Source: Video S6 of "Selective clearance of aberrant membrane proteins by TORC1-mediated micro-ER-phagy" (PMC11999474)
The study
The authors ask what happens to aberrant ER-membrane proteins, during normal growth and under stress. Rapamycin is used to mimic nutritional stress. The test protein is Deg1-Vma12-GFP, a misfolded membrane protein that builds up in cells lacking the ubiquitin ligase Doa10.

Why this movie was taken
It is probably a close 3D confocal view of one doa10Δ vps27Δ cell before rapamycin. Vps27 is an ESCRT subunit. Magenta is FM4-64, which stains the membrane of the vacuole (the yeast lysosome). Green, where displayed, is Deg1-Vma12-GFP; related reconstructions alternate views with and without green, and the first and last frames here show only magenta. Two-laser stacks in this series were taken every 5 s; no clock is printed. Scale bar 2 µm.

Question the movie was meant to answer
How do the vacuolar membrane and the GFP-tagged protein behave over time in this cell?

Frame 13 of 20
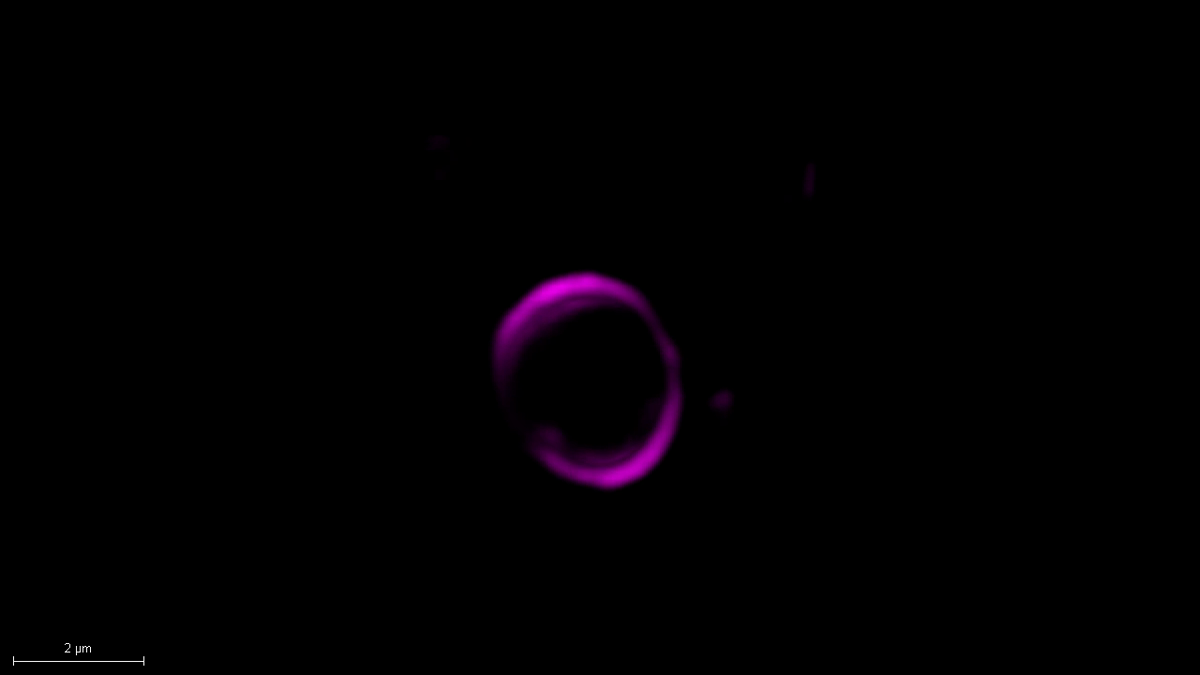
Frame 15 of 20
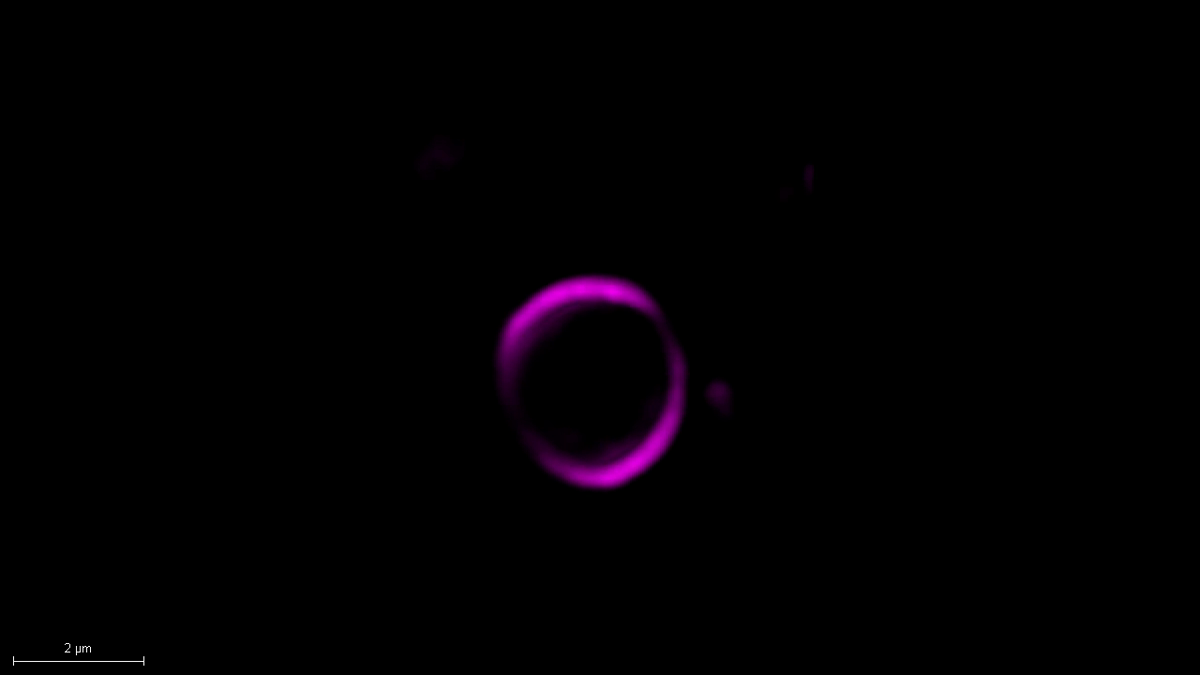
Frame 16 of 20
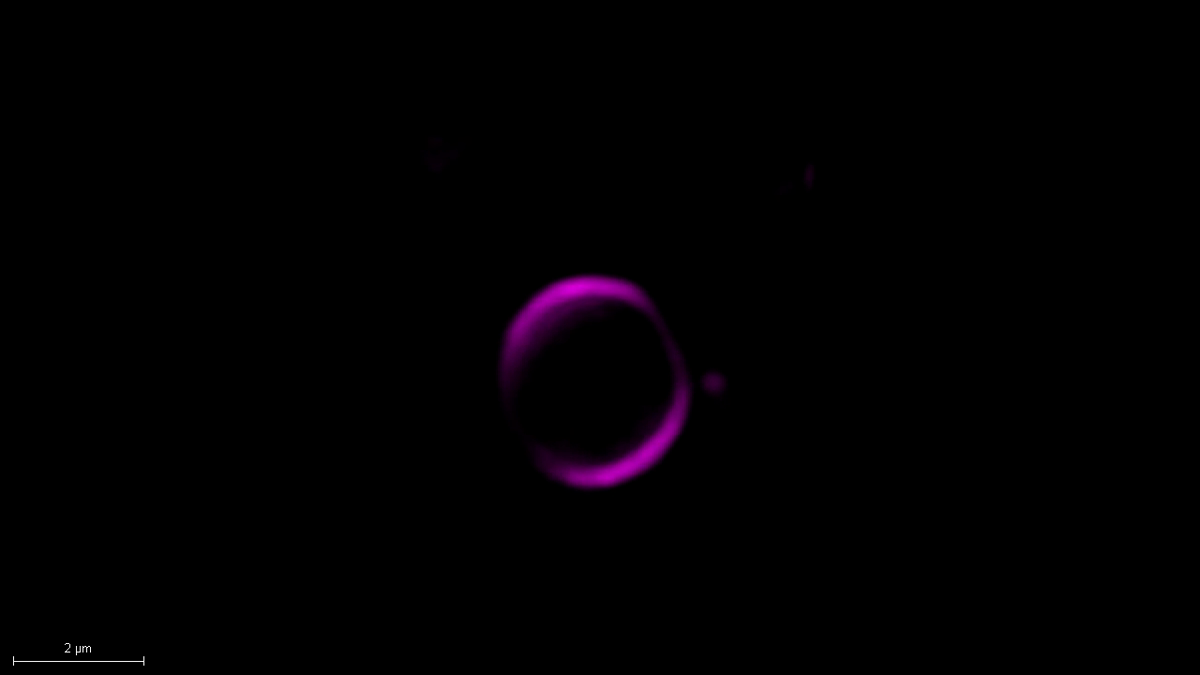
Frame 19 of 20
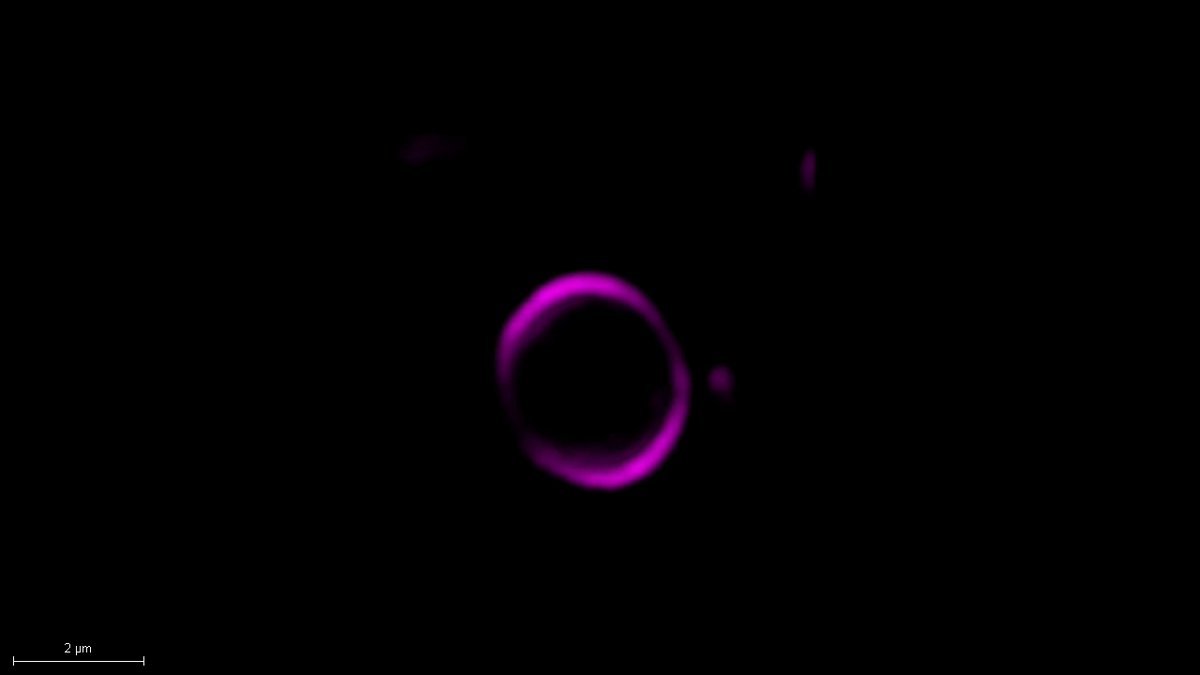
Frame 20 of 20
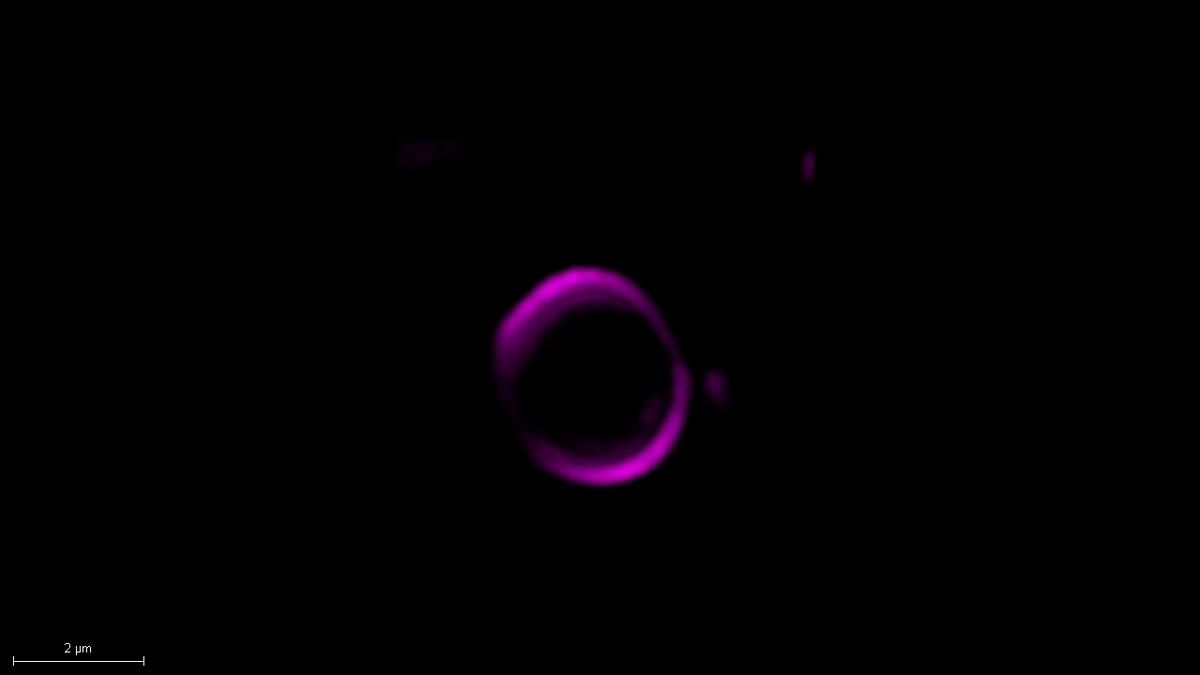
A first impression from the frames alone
Inward membrane structure returns at one fixed site and builds to a separate body. The notes treat the faint patches at frames 12-13 and the body at frames 18-20 as loosely related. Across the sheets they look like one site: weak inward staining appears at nearly the same place on this flank in frames 12-15, again at 17, stands off the rim across a dark gap at 18, lies closer to it at 19 and is brightest and most separate at 20. This flank shows no comparable discrete body in frames 1-11. Random changes in sampled depth need not keep returning structure to one place, so a persistent invagination or a vesicle confined near its origin is a real possibility. That would be microautophagy-like behaviour in an apparently untreated cell and, if the strain assignment holds, without Vps27. Fixed relief on the deeper wall, seen intermittently, is the main rival. No neck or scission is seen, and the movie ends at the peak.

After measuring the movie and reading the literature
Faint body beside one vacuole's edge
In the last three of twenty frames, one yeast vacuole shows a faint membrane body just inside its edge, but whether it is truly inside is untested, and file order points to a strain that keeps its ESCRT gene and in which the paper already counts inward folds in about one untreated cell in eight.

The decisive test cannot be run: nothing deposited shows depth slices or a lumen dye for frames 10-20, so whether this body is inside the vacuole is unknown. What follows concerns one cell.

A yeast vacuole sometimes folds its membrane inward, and a fold can become a vesicle in the lumen. The reader thought one site kept returning and grew into a separate body, perhaps without Vps27. A body is visible: on the right flank, a peak separated from the rim by a darker gap appears in 3 of 20 frames (18, 19, 20), strongest at 20. Before that, an attached bump recurs in this sector, more often in frames 12-20 than earlier, but the count is soft: 3 to 9 of 9 late frames against 1 to 3 of 11 early ones, depending on the setting. Frame 10 already shows it.

Several results count against a building structure. Other stretches of the same wall, and of the vacuole in supplement-8, carry bumps for up to 12-20 frames. The most obvious patch of frames 12-15 is about 90 degrees away. Mean staining of the flank does not rise significantly, and the body shifts and weakens at frame 19. The neighbouring outside spot doubles in brightness at 18-20, as a change in depth might cause, although the two do not correlate overall. Three-dimensional views of this cell, at three early time points only, show uneven inner wall falling across the lumen. In supplement-8, the one comparable movie, no multi-frame body occurs.

The strain assignment is very probably wrong. All three recognisable files fit one numbering: supplement-5 is SV12, supplement-10 is SV1, supplement-17 is SV8. This file then becomes SV13, and supplement-7, the same cell, SV14. The paper cites SV13-16 for atg1-delta cells lacking the GFP cargo, which explains why no frame has green; the doa10 vps27 cell in Fig S2C is strongly green.

Under that identity an inward fold would be ordinary: Fig 4F plots invaginations in about 12-13% of atg1-delta cells with or without rapamycin. Similar structures are published in heat-stressed yeast, also without Atg1 (PMC5805771), and vacuole fusion can leave intralumenal fragments (PMC6299085).

I favour membrane relief or a shallow fold (60%), over a real luminal invagination or vesicle (28%) or sampling fluctuation (12%). Seen: a faint detached-looking body in three frames of one cell. Untested: its depth, its persistence between frames, its cause and its fate.

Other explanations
1) True luminal invagination or a confined vesicle, including a fusion-derived intralumenal fragment: about 28%. For: dark gap in 3 of 20 frames; Fig 4F shows about 12-13% of untreated atg1-delta cells with an invagination. Against: no neck, scission, release or vacuole fusion; no z or lumen test; irregular growth.
2) Sampling or rendering fluctuation with no lasting structure: about 12%. For: recurrence is setting-dependent (3-9 of 9), a second transient patch occurs elsewhere, and the outside spot brightens at the same time. Against: same-direction excess in all six settings.
3) Vps27-independent microautophagy: under 3%, since the strain assignment almost certainly fails.
4) Autophagic body from macroautophagy: unlikely if atg1-delta (established knowledge).

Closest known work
Nearest: PMC11999474 (source, opened): counts the same class of event in what is probably this strain and condition; it does not describe this body. PMC5805771 (opened): FM4-64 invaginations and vesicle-like structures in vacuoles, also in atg1-delta, not significant in vps23/vps24 mutants; differs in heat stress at 40.5 C. PMC6299085 (opened): live vacuole fusion leaves an FM4-64 intralumenal fragment; differs in needing fusion, not seen here. PMC7542719 and PMC6744375 (search summaries only): ESCRT/Vps27 in microautophagy. Left as new: nothing established; only the timing of one ambiguous body in one cell.

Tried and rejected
One common site for all patches in frames 12-20 (two sites about 90 deg apart). Steady brightening (p = 0.29). Strong persistence claim, weakened by the setting check and by long bump runs elsewhere and in supplement-8. Blob detector (missed the frame-20 positive). Frame-by-frame coupling to the outside spot (rho -0.04). The Vps27-lacking strain. First crops missed the vacuole. Supplement-7 cannot test frames 12-20.

